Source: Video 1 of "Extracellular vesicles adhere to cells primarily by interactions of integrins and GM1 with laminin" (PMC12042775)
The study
The authors collect small extracellular vesicles (sEVs) released by human prostate cancer PC3 cells and test, on coated glass and on living recipient cells, how they attach to extracellular matrix components.

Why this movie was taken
It is one of a set filming vesicles together with one matrix component each; here it is laminin. The recipient is a living MRC-5 human fetal lung fibroblast, apical surface, oblique-angle illumination. Green: single sEVs carrying CD63-Halo7 labelled with TMR. Magenta: laminin immunostained with a spontaneously blinking dye (SF650B), shown as a super-resolution dSTORM movie. Each laminin image pools 1,002 raw frames (about 5 s, 200 frames/s), in a window sliding by 6 frames; vesicle images are 6-frame averages. Real-time replay, 33 frames/s. Single merged panel after the title card; scale bar 2 µm. Yellow and white arrowheads are author annotations classifying vesicles by distance to the laminin outline.

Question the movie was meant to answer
Where are the vesicles relative to laminin structures on the living cell surface, and how do their positions change over time?

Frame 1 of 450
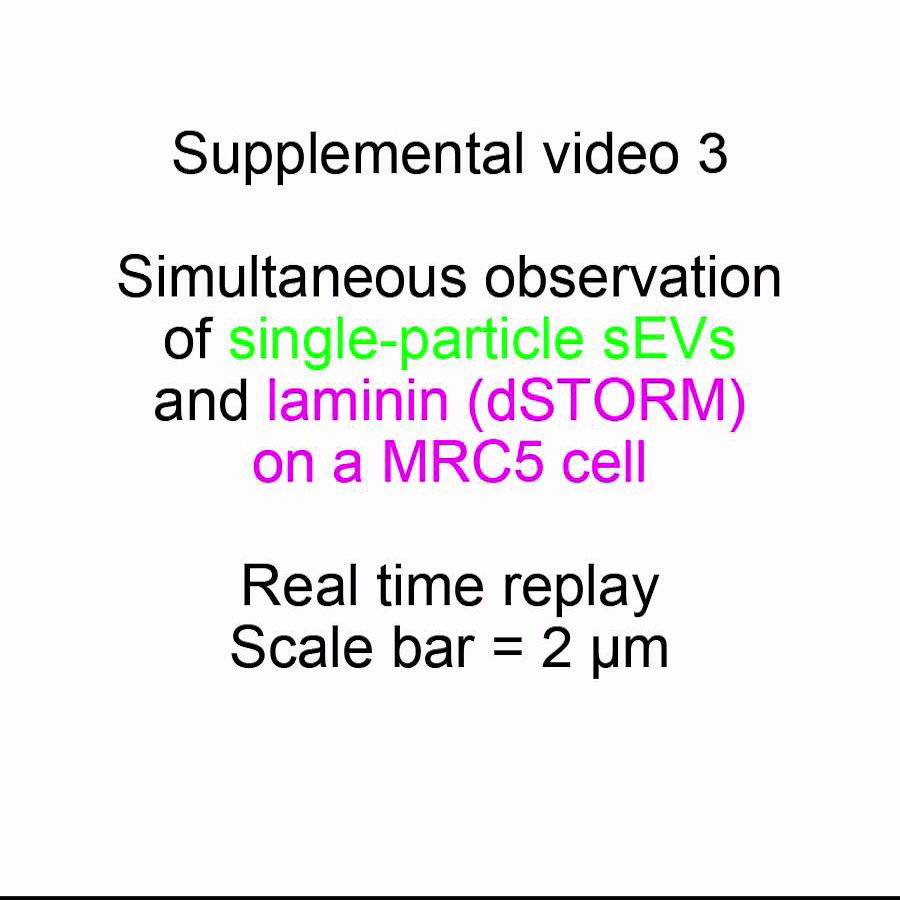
A fibroblast meets vesicles shed by another cell at its outer coat, where matrix molecules and their receptors project from the plasma membrane. Here the recipient is a living MRC-5 lung fibroblast, and the visitors are small vesicles from PC3 prostate cancer cells, each marked by the tetraspanin CD63 carrying TMR-labelled Halo7.

Laminin is a large αβγ heterotrimer best known from basement membranes. Cells hold it through integrins such as α3β1, α6β1 and α6β4, dystroglycan and sulfated glycans. Small vesicles carry integrins too, often complexed with tetraspanins, so a vesicle could probably grip laminin on the recipient surface directly. It could instead bind another matrix component or a membrane receptor, or touch down and leave.

The experiment separates these options by position and motion: a tethered vesicle should stay on or beside laminin and jiggle little, whereas an unattached one should wander or vanish. Each laminin image pools about 5 s of antibody-dye blinks, so laminin rearrangements faster than that will be blurred while vesicle motion is followed far more quickly.

The cell's state is not yet visible: this frame is only the title card, naming vesicles, laminin and the MRC-5 cell, so it says nothing yet about binding.

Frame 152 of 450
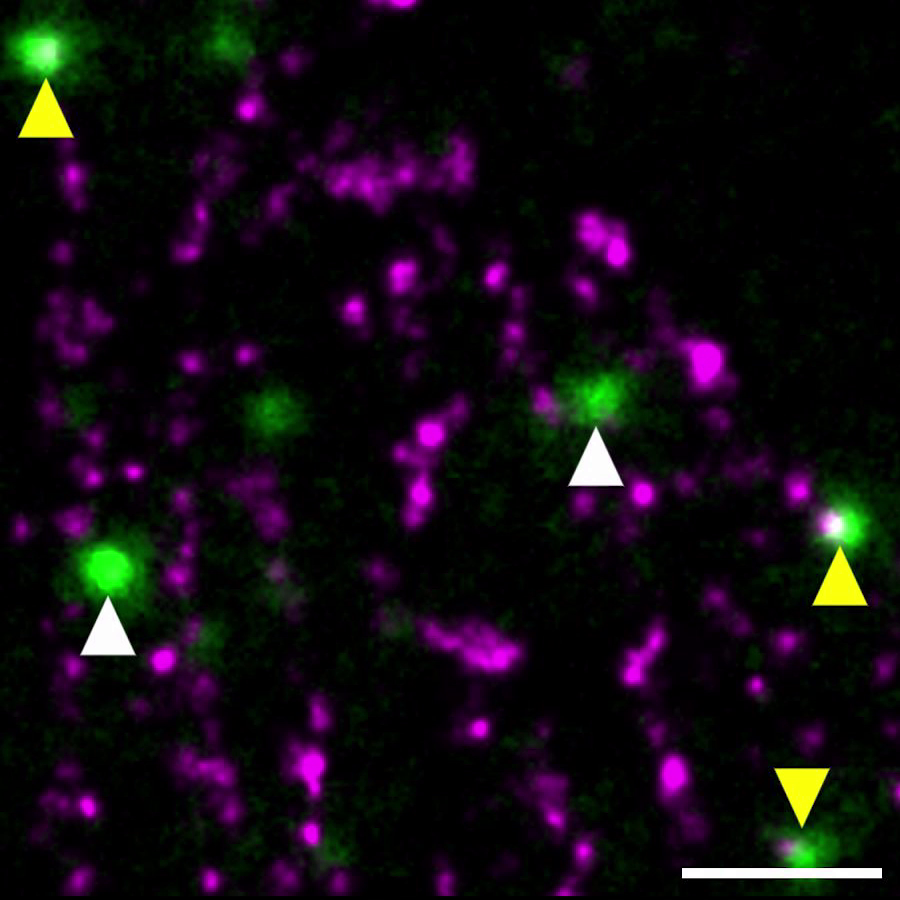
The fibroblast carries laminin on its apical surface as scattered clusters, not as a continuous basement-membrane sheet. Many are small puncta, and others join into strings or patches up to about 1.5 µm long, separated by laminin-poor membrane. This patchiness probably reflects laminin held locally by receptors and other matrix, although sparse antibody labelling could also break up a finer network.

PC3 vesicles are present on this surface in both settings. Three of the five marked CD63 vesicles overlap or touch a laminin cluster, their centres within roughly 0.2 µm of it, close enough for vesicle integrins to grip laminin. The other two lie about half a micrometre from the nearest clear cluster, so they are probably held by another matrix component or a membrane receptor, or by laminin the antibody missed. At least four dimmer, unmarked vesicles are also present, including one near the upper-left vesicle that has no laminin under it. Because each vesicle appears as a diffraction-blurred spot larger than its true size, overlap shows proximity, not binding, and about a fifth of this surface lies within 0.1 µm of detectable laminin, so some overlap is expected by chance. Whether these vesicles are tethered depends on their motion, which this first view cannot show.

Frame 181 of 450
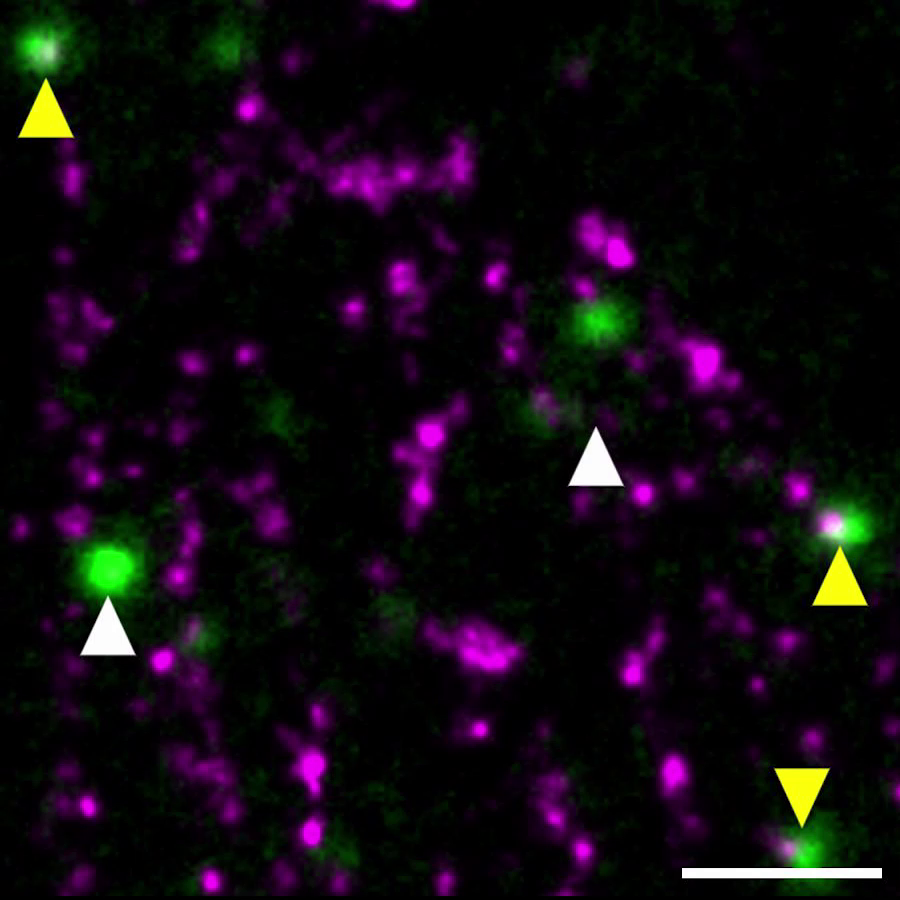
The three laminin-associated vesicles stay put over this interval of about 0.9 s, their centres holding to within a few hundredths of a micrometre, while one of the two off-laminin vesicles roams. It is mobile from the first frames: it shifts sideways by about 0.3 µm and back, then moves about 0.7 µm within roughly 0.15 s and afterwards drifts sideways about 0.4 µm, ending some 0.35 µm from a laminin punctum. The quick step is faster than typical actin flow or motor transport and the path turns, so thermal motion is more likely. The path is continuous from frame to frame, so this is one vesicle moving, but its spread is more than tenfold slower than free diffusion of a 100 nm particle, so something probably still restrains it. A dimmer CD63 signal overlaps a laminin punctum beside its first position, probably a second vesicle.

The other off-laminin vesicle hardly moves, so lying off laminin does not mean being free: another matrix component, a receptor or undetected laminin may hold it. The stationary vesicles beside laminin fit tethering, though a second is too short to show how durable it is. The main laminin clusters keep their positions, as expected of an anchored matrix, although the 5 s pooling would hide fast changes.

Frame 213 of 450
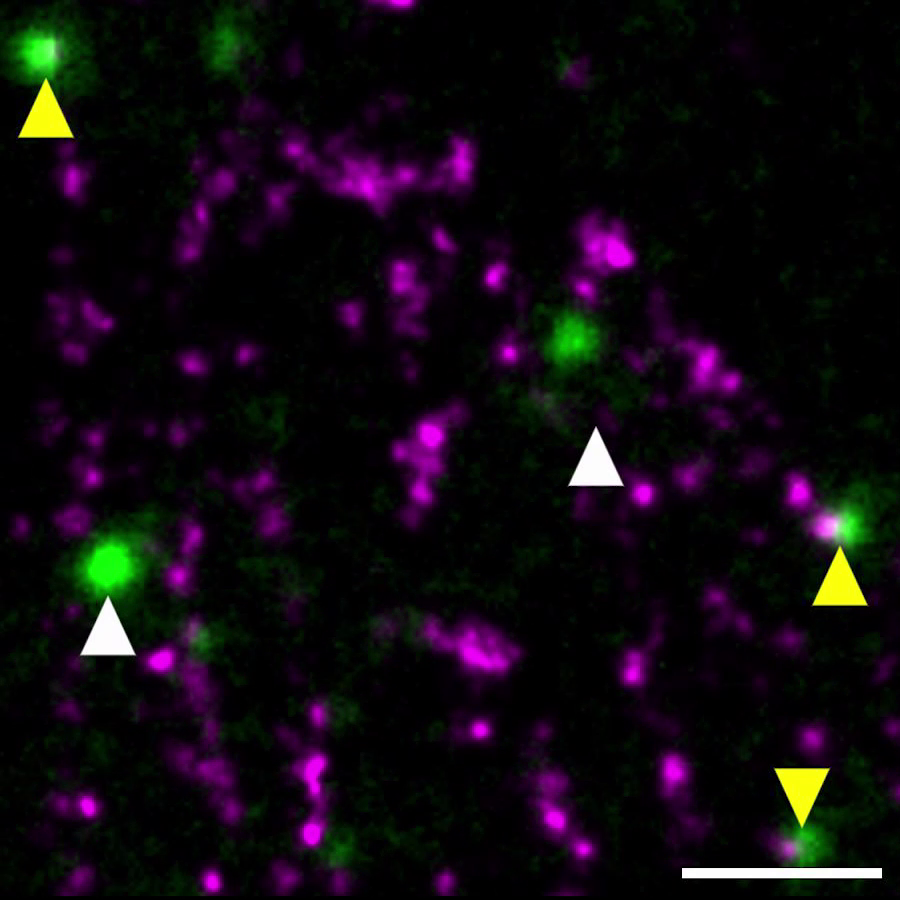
The wandering vesicle stays on a short leash: over about 1 s it moves back and forth between laminin clusters but remains within roughly 0.7 µm. It jumps about half a micrometre away from its starting position, returns, and drifts off again, never settling on the nearby laminin puncta. A freely diffusing vesicle of about 100 nm would typically travel several micrometres in this time. It is probably loosely held, by a flexible matrix strand, a mobile receptor or a moving membrane protrusion. Its brief dimming and spreading may reflect fast motion or a shift in height. The faint CD63 signal on the punctum it passed earlier fades almost to nothing, which could be bleaching or departure.

The three laminin-associated vesicles remain beside their puncta, now for nearly 2 s, which strengthens the case for tethering but does not show that laminin itself is the binding partner. The other off-laminin vesicle is just as stationary, so firm attachment does not require detectable laminin. The laminin layout persists; changes in brightness within clusters are expected from dye blinking.

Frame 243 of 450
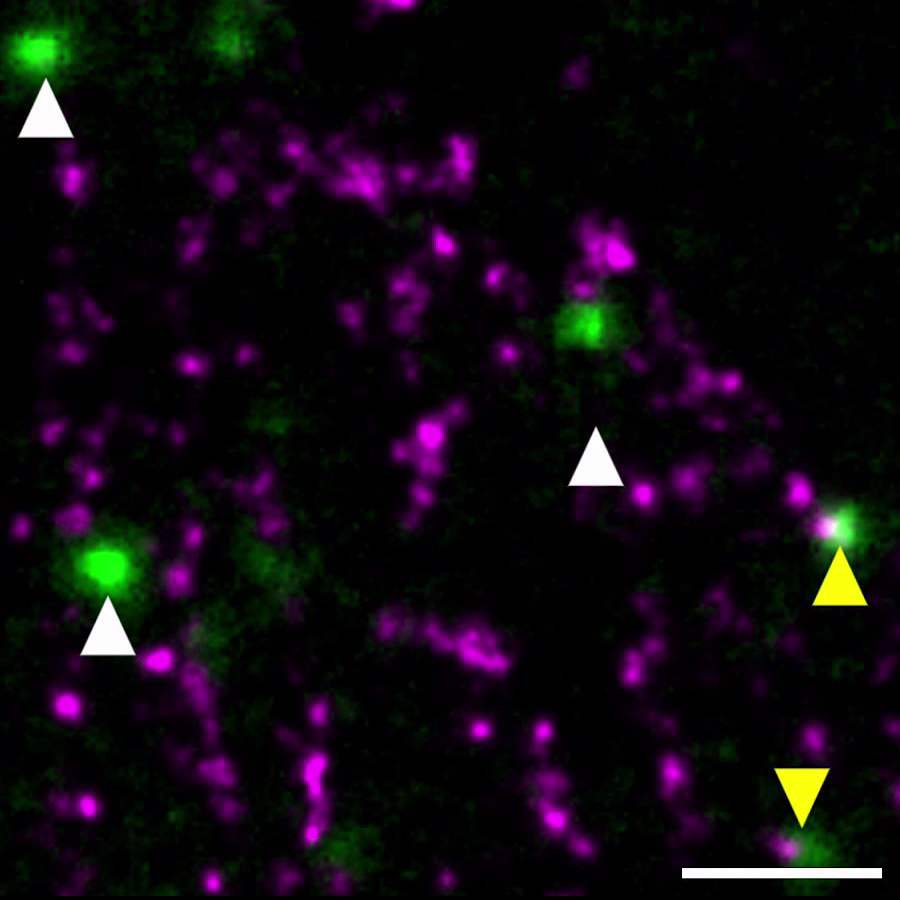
The vesicle at the upper left loses its detectable laminin partner without leaving its place. The laminin beneath it, already weakened, drops out over about 0.25 s near the end of the interval, yet the CD63 signal shifts by only about 0.02 µm, so the authors' marker now classes it as off-laminin. The likeliest cause is a burst of dye blinks passing out of the 5 s pool, not laminin being removed. A strong punctum below the lower-left vesicle builds up from almost nothing over roughly a second, with no visible source, probably by the reverse process. This weakens my reading of the upper-left vesicle as laminin-tethered: its hold either never needed this laminin or relies on laminin that is no longer detected.

The wandering vesicle keeps to its short leash, moving within roughly 0.55 µm and ending just below a laminin cluster without clearly settling there. The other two laminin-associated vesicles, now beside their puncta for nearly 3 s, and the stationary off-laminin vesicle still suggest stable attachment by more than one possible contact.

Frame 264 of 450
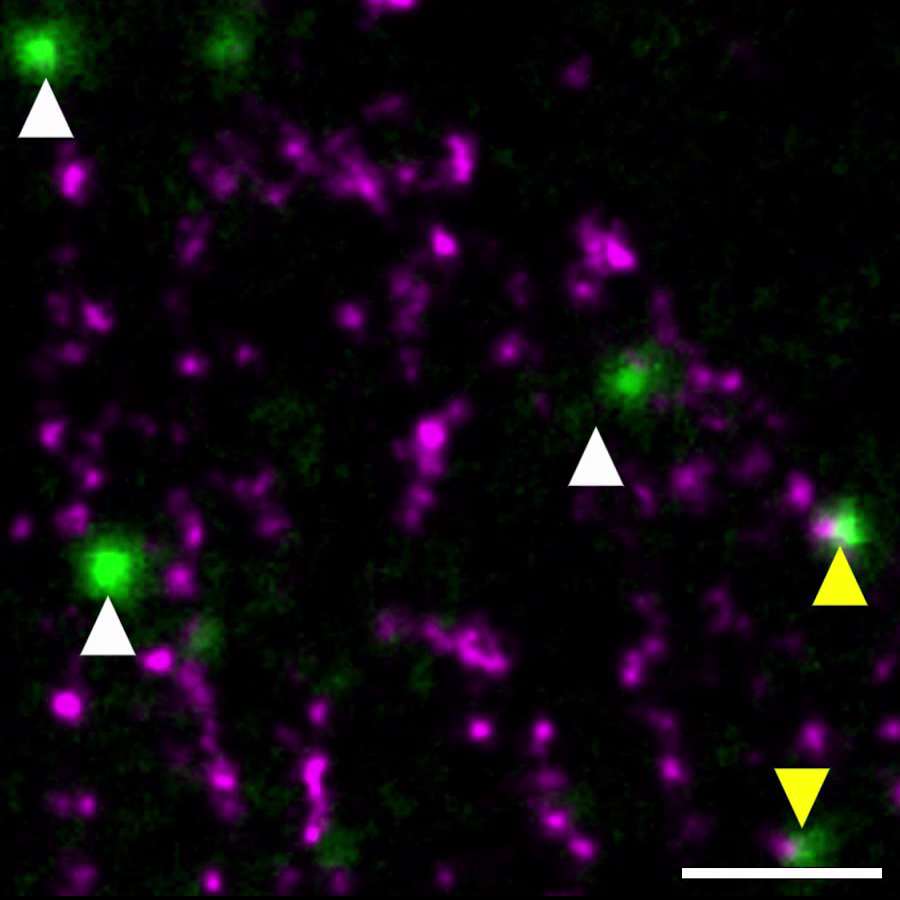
The wandering vesicle leaves one laminin cluster and reaches the neighbouring string, without the laminin moving to carry it. It first shifts slightly sideways, then swings across, ending about 0.7 µm from its start after 0.64 s, with its edge near faint laminin. Its CD63 signal dims and spreads midway, then recovers, probably from motion blur or a brief change in height. This pace is well below free diffusion for a 100 nm vesicle and closer to that of a mobile membrane protein, so a diffusing receptor or a flexible matrix tether is plausible. The earlier approach to laminin was evidently passing proximity, not capture.

To the right of the lower-left vesicle, a faint vesicle touches down in a gap between laminin puncta, holds one place for about 0.3 s and is gone. It stays too still to be diffusing freely, so it was probably caught briefly by something other than detectable laminin.

The upper-left vesicle stays put without detectable laminin, supporting another anchor or unseen laminin. The two laminin-associated vesicles and the other off-laminin vesicle also hold, now for about 3.4 s. A bright punctum touching none of the marked vesicles fades, most likely through dye blinking.

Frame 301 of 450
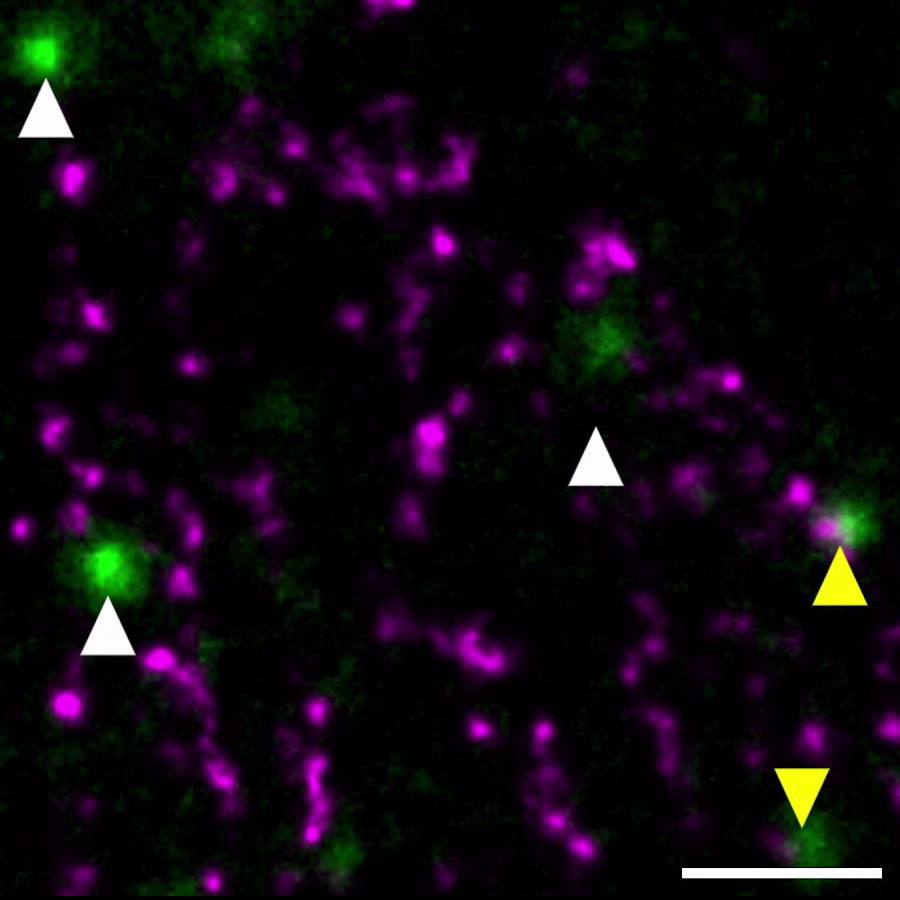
The wandering vesicle lingers beside the faint laminin string instead of crossing it. It jumps about half a micrometre toward the upper laminin cluster within roughly 0.2 s, then goes back and spends most of the next 0.8 s at the string's edge, with repeated short excursions away and its CD63 signal often overlapping the faint laminin. It then returns toward the cluster, ending about 0.5 µm from where this interval began. The last crossing was therefore probably one leg of confined motion, not directed transport. Repeated short contacts could be weak, reversible binding, but a vesicle bouncing within a confined area would also pass the string this often. Having explored much the same small area for about 4.5 s, it is more likely held by a flexible tether or a confined mobile receptor than moving freely.

The upper-left and lower-left vesicles remain anchored without a detectable laminin partner. The two laminin-associated vesicles also stay beside their puncta; the lower one keeps its place while its laminin signal falls by more than a third, which dye blinking can explain. An unmarked vesicle by the lower-left string loses more than half its CD63 signal in a single step without moving, as expected when a dye bleaches.

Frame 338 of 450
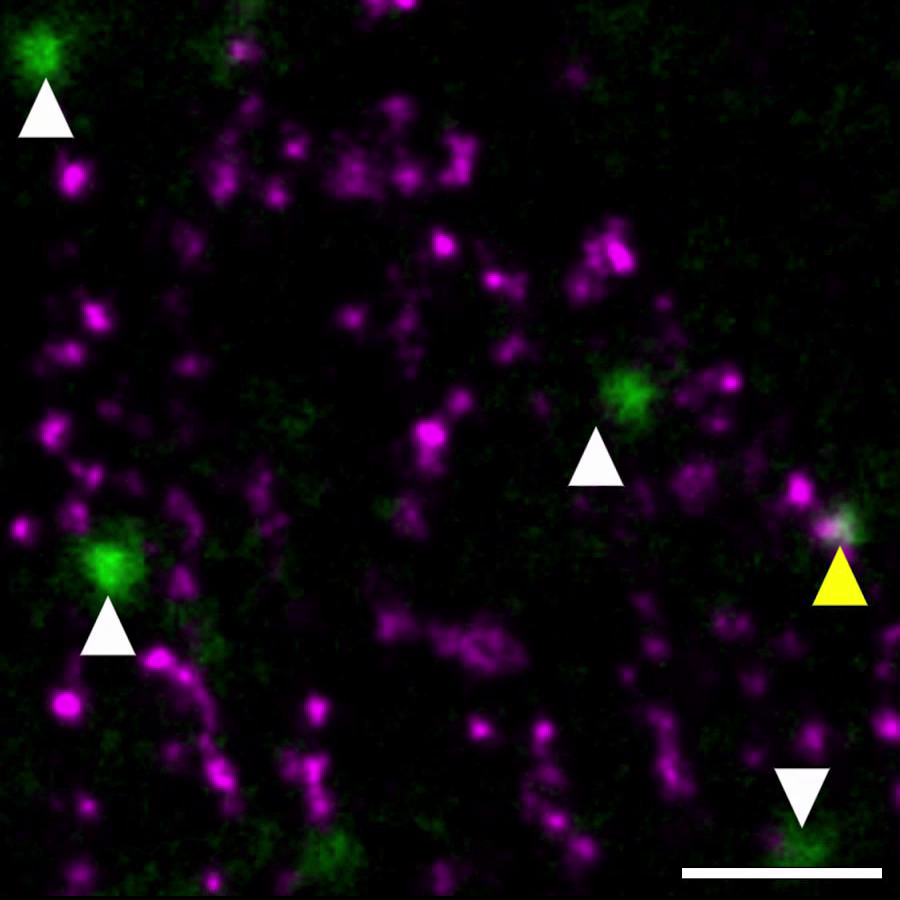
A passing vesicle meets laminin and is not captured. Its diffuse CD63 signal enters beside the upper laminin patch, crosses the gap, drops onto the cluster above the wandering vesicle, overlaps it for about 0.1 s and leaves again, about 0.36 s in all. Followed frame by frame it is most simply one visitor, and its steps of up to a micrometre or more per 0.03 s give a diffusion rate near 5 µm²/s, as expected for a free 100 nm particle. By comparison the wandering vesicle is clearly restrained: it still turns back and forth within about 0.8 µm, including a late jump of nearly that distance away from the cluster, which fits a loose tether or confined receptor.

The lower-right vesicle is now classed as off-laminin, although its CD63 signal moves only a few hundredths of a micrometre; the laminin beside it has faded. The reverse happens to an unmarked vesicle near the upper-left one: it has been there all along, and a laminin punctum now builds up beside its centre over about a second. In both cases laminin detection changes around a fixed vesicle, so blinking is a better explanation than release or docking. Only the vesicle at the right remains marked as laminin-associated, so lasting attachment still does not track detectable laminin closely.

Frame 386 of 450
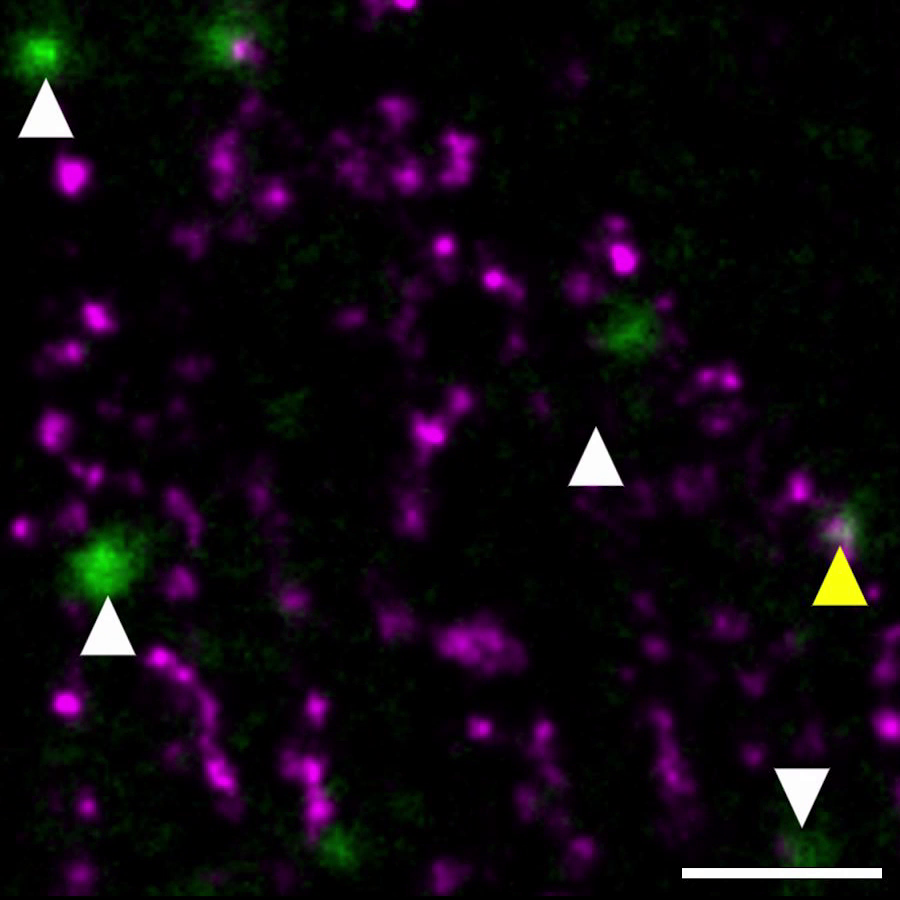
The wandering vesicle makes several returns toward the upper laminin cluster but does not lock on. It rests near the lower string for about 0.3 s, moves about half a micrometre toward the cluster within roughly 0.2 s, and then repeatedly drops back and climbs again by up to about 0.6 µm. Its centre usually stays a few tenths of a micrometre from clear laminin, so the visits look like confined motion that happens to pass laminin, not capture. A loose tether or mobile receptor still explains this best.

The unmarked vesicle near the upper-left one stays in place as the laminin beside it strengthens further and levels off. Its CD63 signal also recovers to about its earlier brightness, probably through a small change in height, so this is not a new arrival. Elsewhere, bright CD63 signal flashes twice within about 0.2 s above the wanderer's area, away from clear laminin, and is gone: probably another free vesicle passing, or two.

The upper-left, lower-left and lower-right vesicles hold without clear laminin contact, and the vesicle at the right keeps its laminin neighbour, so position alone still does not identify the anchor.

